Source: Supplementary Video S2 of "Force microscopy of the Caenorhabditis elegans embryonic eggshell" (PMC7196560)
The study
The authors press a fine force-sensing tip onto live wild-type (N2) C. elegans embryos lying on glass in egg buffer, recording force against indentation depth. They compare untreated eggshells with shells exposed to bleach, or to bleach and then chitinase, at several embryonic stages.

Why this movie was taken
It illustrates the indentation experiment. It is an edited sequence with fades and printed labels. The upper left panel is a bright-field image from an inverted microscope (20x objective), looking from below through the glass; there is no fluorescent marker. A label at the start reads "Living twitching embryo"; twitching is the stage before hatching, when the embryo moves. The schematic at right is a side view: the tip above the embryo, the glass, the objective below, with Fz the measured force and Δz the indentation depth. The tip is tungsten, with a radius of at most 1 µm. Other parts of the frame are empty at the start and may be filled later. Scale bar 10 µm. The shell treatment of this embryo, the frame interval and the playback speed are not given.

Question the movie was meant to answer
How do the embryo and its shell respond, in outline, movement and measured force, when the tip is pressed into the egg?

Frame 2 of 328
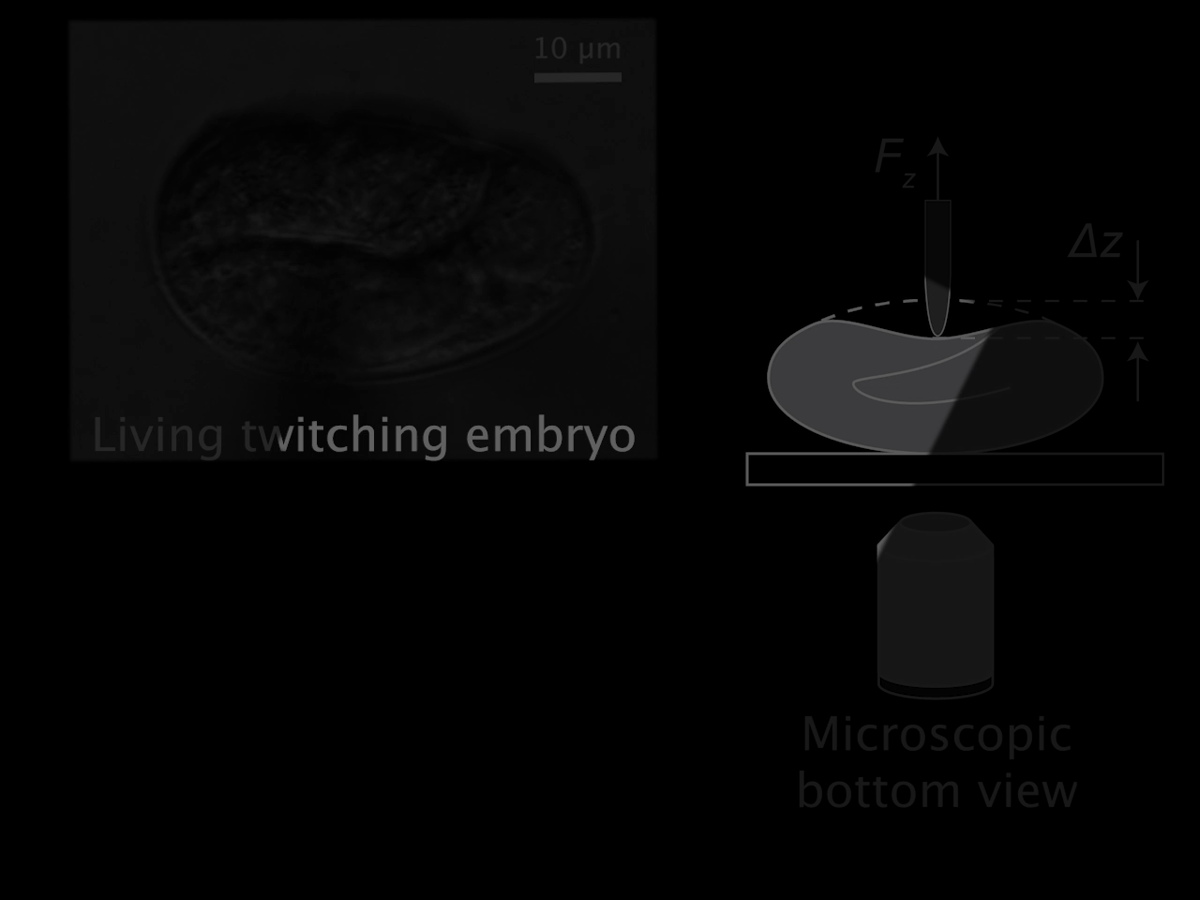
The system is a late C. elegans embryo sealed in its eggshell, a thin, stiff case that keeps the soft animal in shape until hatching. From other work, the shell has an outer vitelline layer, a chitin layer without which the egg loses its oval form, and an inner proteoglycan layer; beneath these lie fluid and a permeability barrier around the embryo (PMC5603424). By the twitching stage, epidermal actomyosin has squeezed the ball of cells into a worm, and newly working body-wall muscle bends it. Because the shell does not grow, the lengthening worm must fold.

This embryo is at that stage: a long cleft separates the apposed parts of its folded body, which nearly fill an oval shell about 50 by 30 µm. The oval is not perfectly smooth: along one flank it swells into a low, dark bulge beside a body fold, with a notch near the fold's rounded end. The label says the embryo is twitching, but one still cannot show movement.

The tip will push on the upper shell, and the force at each depth will combine shell bending and stretching with resistance from the fluid and body inside; muscle contractions may add fluctuations. The dent in the schematic is only illustrative. The bulge lies at the flank rather than beneath the probe's blurred shadow, so it need not be a dent, but a shallow dent facing away from the objective could be missed and contact cannot be judged yet.

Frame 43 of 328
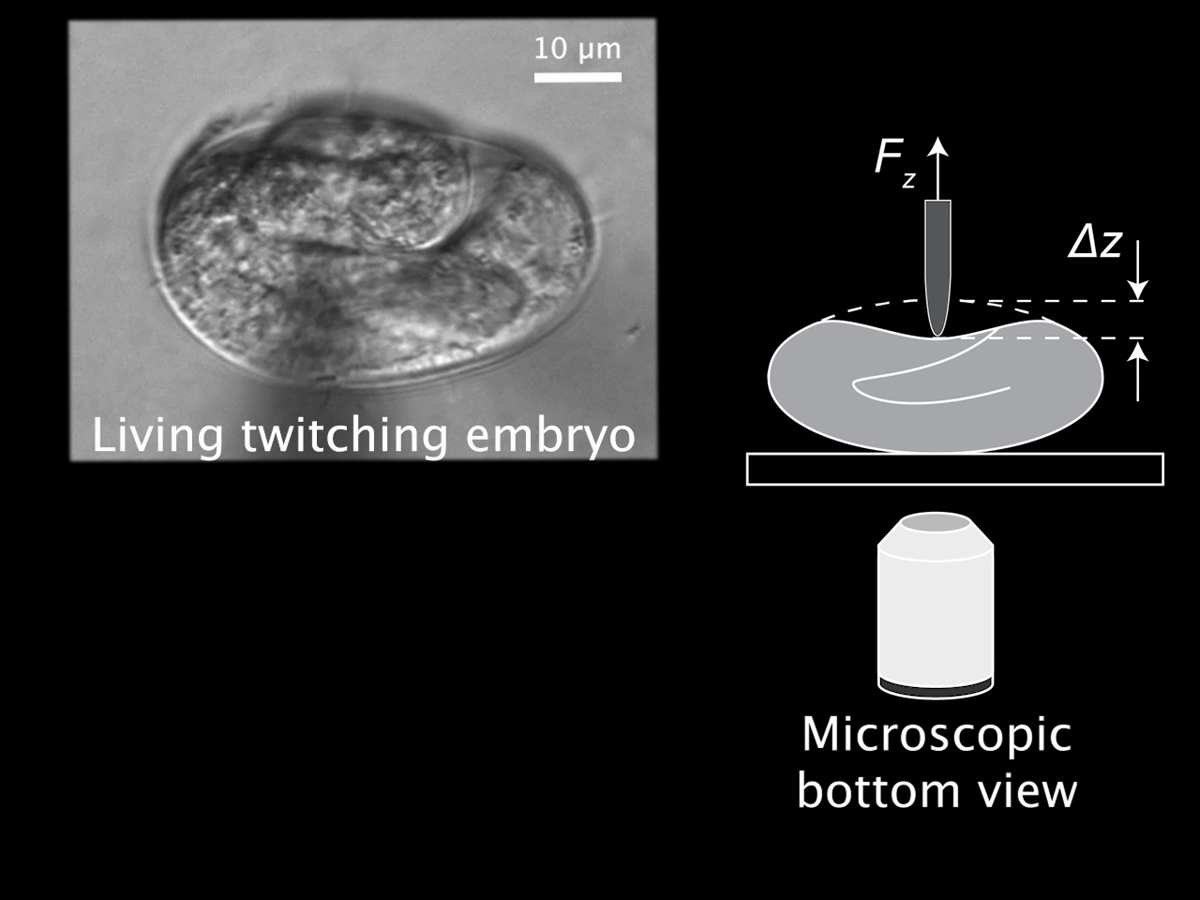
The embryo is alive and moving itself inside a shell that keeps nearly the same outline. The long cleft between its folded body parts holds at first, then within a few frames loses its end near one pole as granular tissue moves into that region. The body then shifts more gradually, leaving a short cleft beside a more sharply rounded body contour.

Body-wall muscle probably drives this: bands contracting on one side bend the worm, and the confining shell turns that bending into sliding and rolling. A roll would also carry the cleft out of focus, so its shortening does not mean the tissues have fused. Pushing by the tip could contribute, but a rearrangement this broad inside a stable oval fits twitching better than a local dent.

The dark bulge along one flank moves with the embryo: as the rounded fold shifts, the notches at its two ends slide about 1 µm the same way and its crest rises by somewhat less. The living fold therefore probably shapes it, either by pressing a flexible shell outward or as out-of-focus body at the edge. A blurred shadow crossing the opposite shell edge is probably the probe, out of focus above. It holds steady and then darkens over the egg late in the interval, as if the tip had begun to descend, but without a force trace, contact remains unproven.

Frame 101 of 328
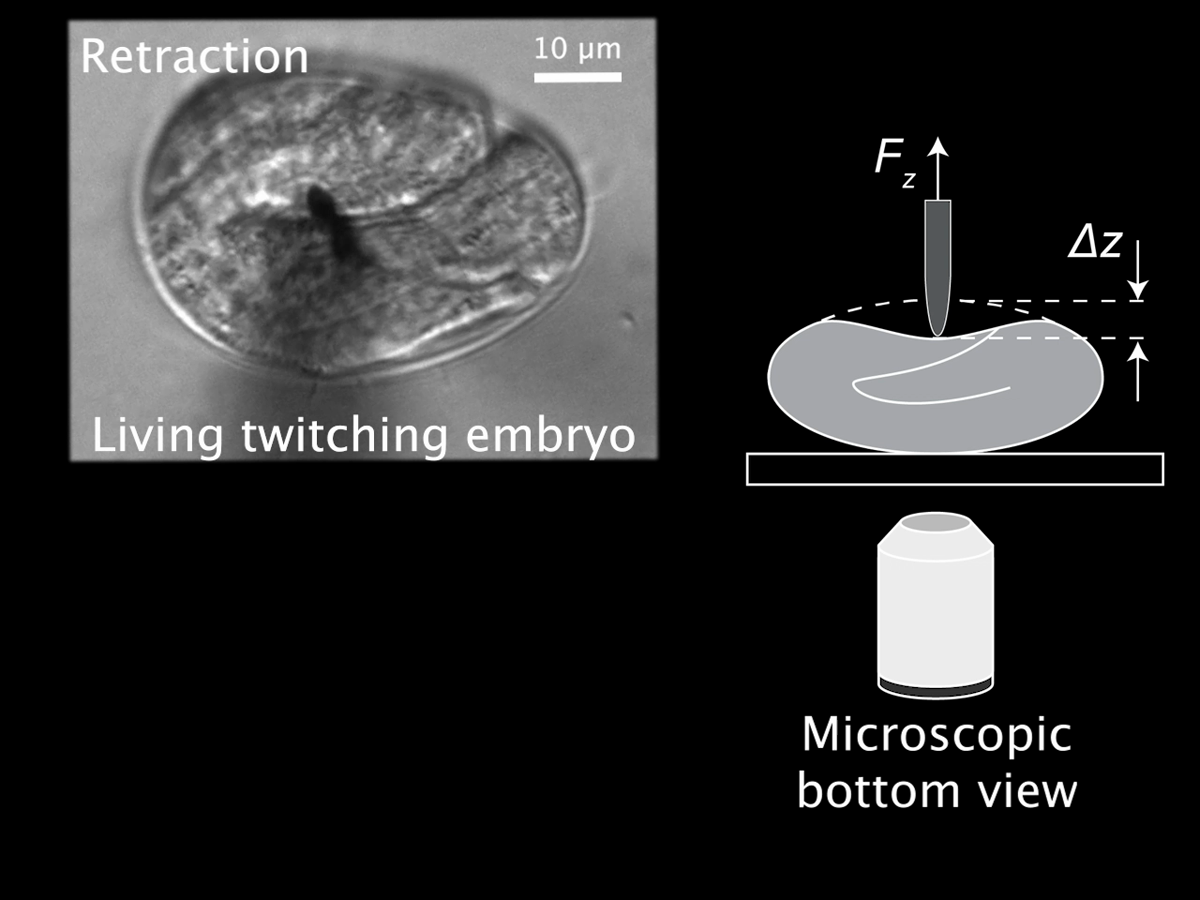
The egg yields to the tip by flattening and spreading sideways, not by denting only under the point. As indentation begins, the probe's blurred shadow resolves into a sharp tip over the cleft, so it has probably carried the upper shell down toward the focal plane. The bulged flank moves out by 4–5 µm while parts of the opposite edge move in by about 1–2 µm, so the short axis broadens by a few micrometres and the egg also shifts or rolls away from the slanting probe. The long axis shortens by about 1 µm.

The contents are nearly incompressible, so fluid and tissue displaced downward probably push the flexible shell outward. The notch in the flank deepens at the rounded end of the fold, as expected if load presses the fold against the shell and leaves the gap beyond it unsupported. Body folds shift and the cleft lengthens past the tip, with creases running away from it; load and muscle may both contribute.

The folds then appear motionless only because the video is held on one image while the tip is pointed out. The held stretch cannot show whether compression stops twitching. When the video resumes, the egg is still spread by about the same amount.

No leakage or rupture is evident. Retraction is labelled, but the tip remains sharp and the egg still spread, so recovery cannot yet be judged.

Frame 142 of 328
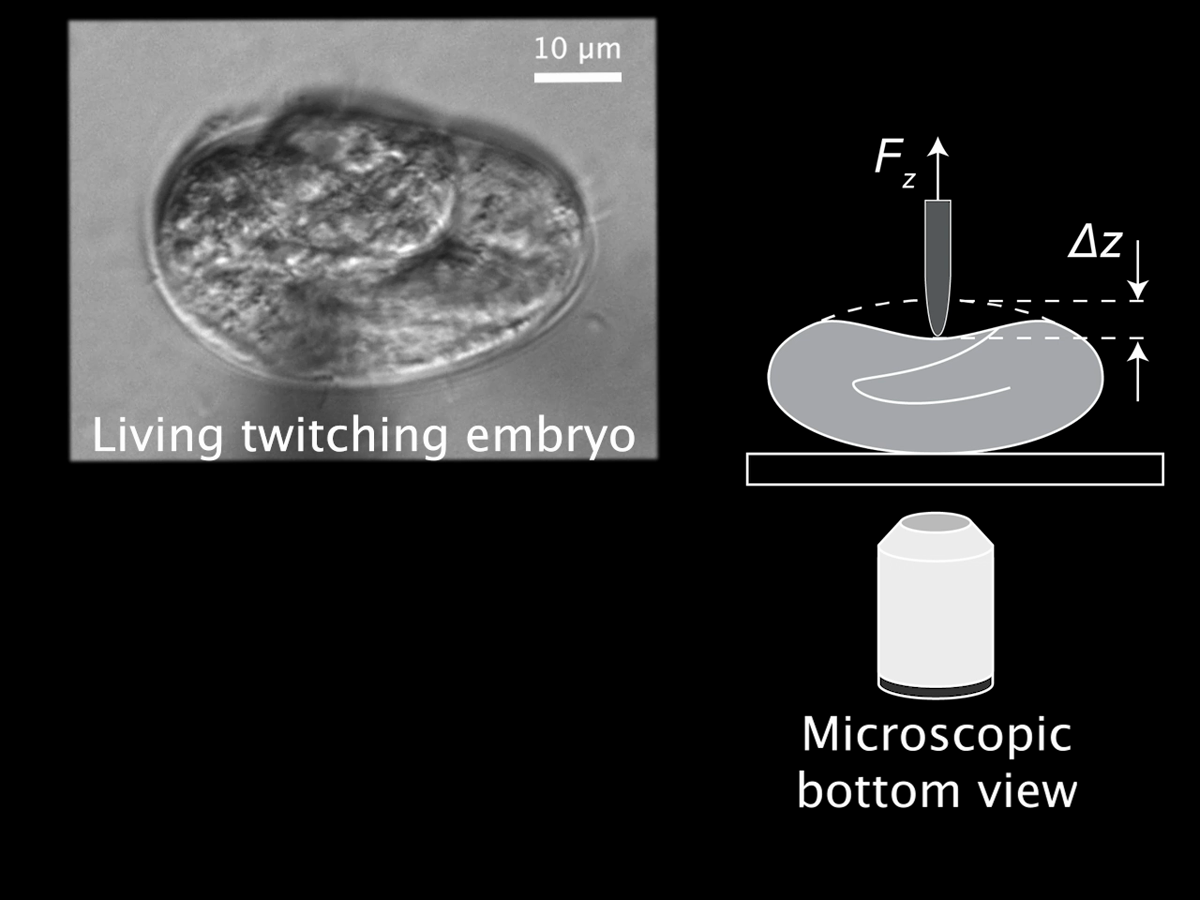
The egg recoils as the load comes off, so much of its flattening was elastic. The outline narrows by roughly 2–4 µm across the short axis, depending on where along the egg, while the long axis regains about 1 µm. This begins while the tip is still sharp and ends soon after it blurs out of focus. The deep notch opens out and the creases running from the tip fade. The bent, stretched shell probably releases stored energy as it rounds up, drawing fluid and tissue back beneath the former dent.

The embryo survives and moves again. Once most of the recoil is over, the long cleft breaks up and the rounded body fold pulls back from the nearer pole, with its granular tissue rearranging while the shell changes little. Muscle-driven bending or rolling fits this later movement better than passive recoil.

The dark bulge persists, so it is not purely load-dependent, but it is not fixed either: its shallow end notch travels back several micrometres with the retreating fold, and a sharper notch forms at its other end. A bulge that follows the fold is better explained by the living body pressing on the shell, or lying out of focus at its edge, than by a lasting crease. No leakage is evident, but complete recovery is not established.

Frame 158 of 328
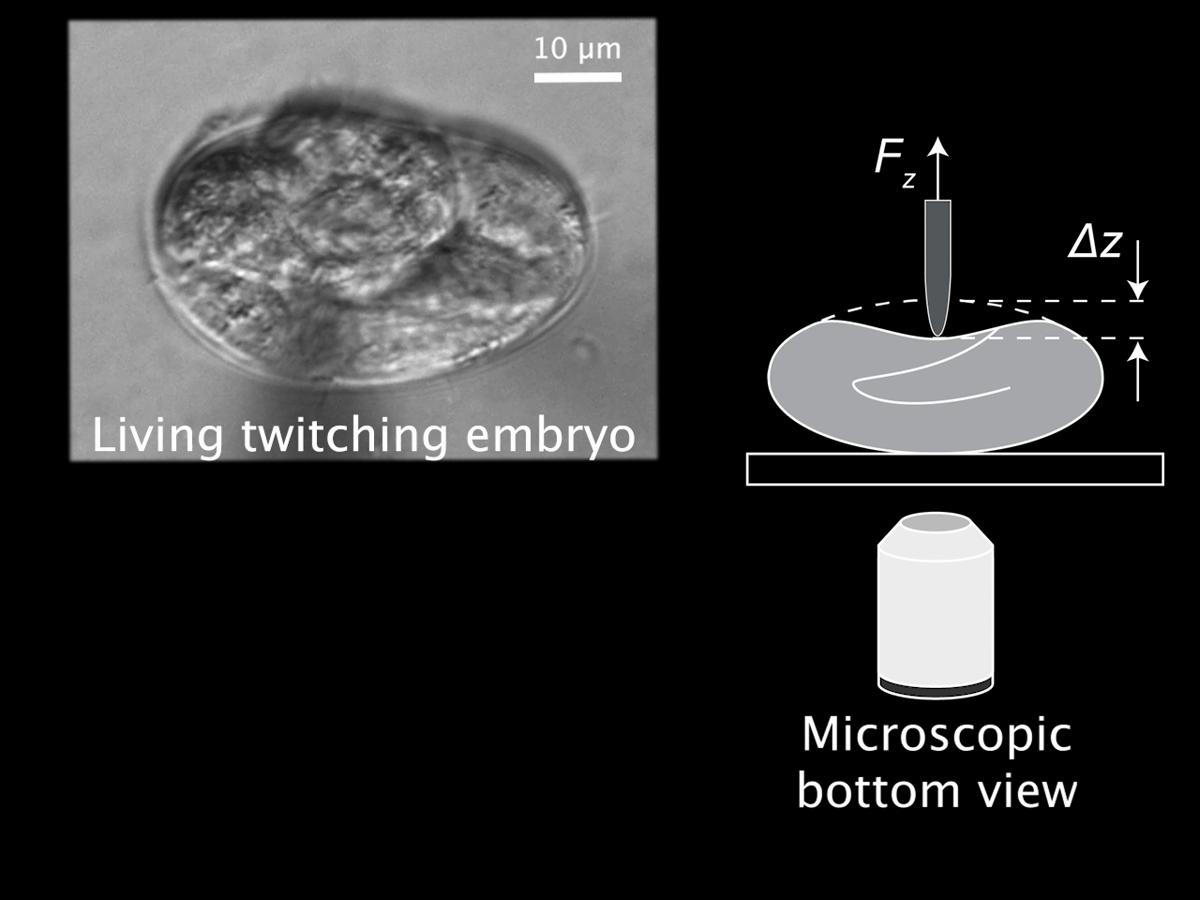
The embryo keeps moving after unloading, now mostly by turning within its folds rather than sliding along the shell. The end of the rounded body fold barely moves, yet the tissue inside it changes gradually: coarse granules give way first to crossing creases and then to an oval contour nested within the fold. Its boundary with the neighbouring body segment also becomes more distinct. Rolling about the body axis, driven by body-wall muscle, would bring different tissue into focus in this way; from other work, each bout of embryonic muscle contraction is accompanied by rotation (PMC11189629). A focus shift is less likely because the shell edge stays about equally sharp. The oval could be an internal organ or a deeper fold seen nearly end-on; its identity cannot be settled here.

The shell itself does not visibly change. With the probe still only a blurred shadow, the fast elastic recoil appears finished. The dark bulge also holds still, which is what its link to the rounded fold predicts, since the fold's end stays in place while the body turns behind it. The sustained movement argues against immediate paralysis from the indentation.

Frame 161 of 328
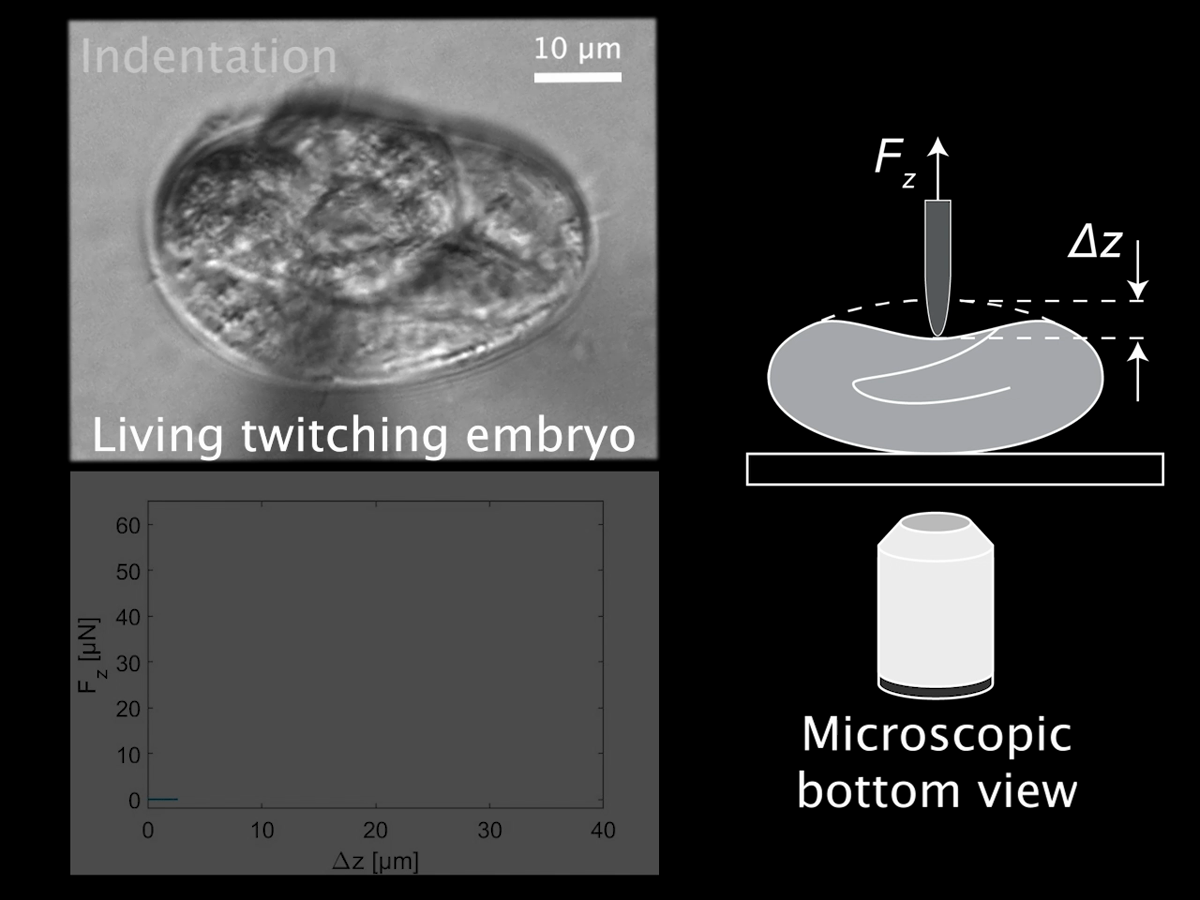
The egg is not yet resisting the tip. A second indentation is labelled, and the newly shown force trace stays flat near 0 µN as Δz advances to about 2.5 µm. Δz here therefore probably includes travel through buffer before contact, rather than shell deformation alone. A very light touch could still be hidden on a scale reaching above 60 µN. The unchanged outline and still-blurred probe also fit an unloaded shell.

Inside, the embryo keeps shifting slightly: the oval contour within the rounded fold and the boundary with the neighbouring segment change a little. With no measurable load, these movements are best explained by the embryo's own muscles, and they do not register as force fluctuations because the tip is probably not yet mechanically coupled to the shell. The dark bulge is present at near-zero force, strengthening the case that it is not produced by the current load. Whether the first indentation softened the shell cannot be judged yet.

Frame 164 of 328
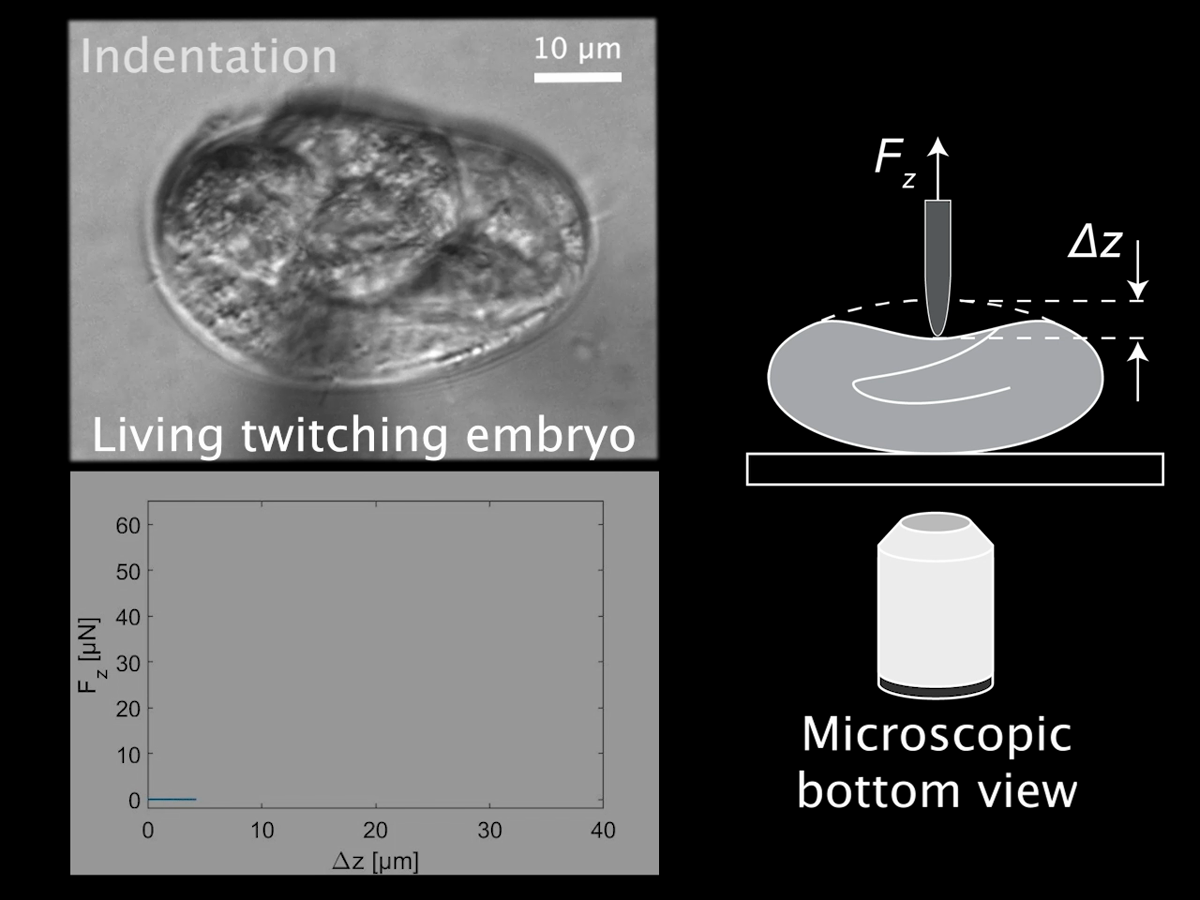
The embryo is still moving under its own power, and the shell is still carrying no measurable load. As Δz advances steadily from about 2.5 to just over 4 µm, force stays flat near zero, the outline holds and the probe remains blurred. This strengthens the reading that the tip is still travelling through buffer, since a stiff shell indented by that much would be expected to push back visibly on this scale.

Inside, the body segment near one pole takes on a clearer rounded contour, and the groove separating it from the central fold becomes more distinct. The oval within the central fold also shifts slightly and sharpens at its margin. Because these changes occur without load, muscle-driven rolling probably brings the neighbouring folds into more end-on view. Even this broad internal movement produces no force fluctuation, as expected if the tip has not yet touched the shell.

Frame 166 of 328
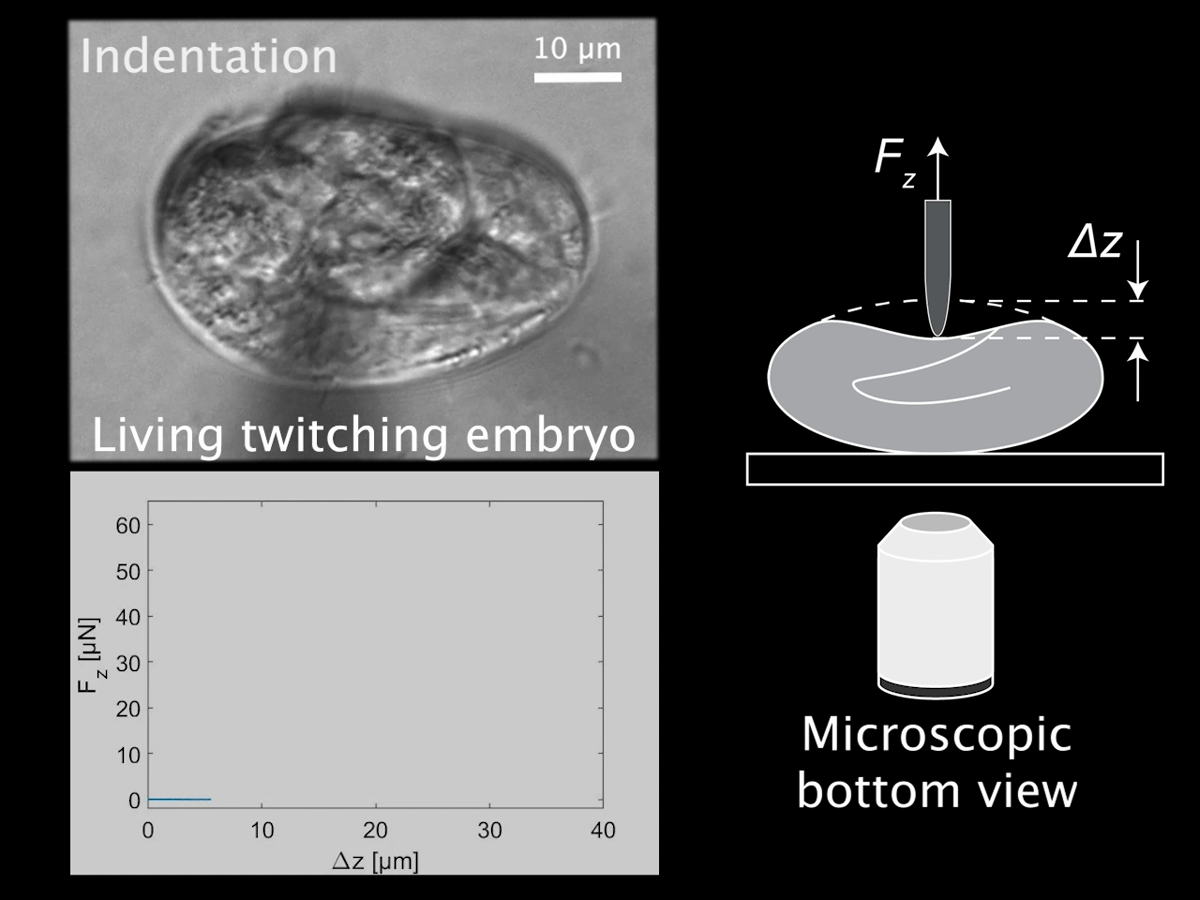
The embryo twitches again while the shell still carries no measurable load. The body segment near one pole loses the rounded contour it had just gained, and its groove against the central fold becomes less distinct. Within the central fold, the oval margin also breaks up into coarser creases and granules. The segment's earlier rounding was therefore transient, as expected if alternating contractions of opposing body-wall muscles roll the body one way and then another. The change builds over both frames of this interval rather than in one jump, so it looks like a continuing roll more than a single sharp twitch.

The rotation seems limited: the far edge of the central fold and the creased segment beyond it stay nearly in place, probably because the tightly packed folds and shell constrain them.

Δz advances steadily from about 4 to 5.5 µm with force flat near zero, while the outline holds and the probe stays blurred. The tip is thus probably still approaching, and internal motion alone again produces no force signal.

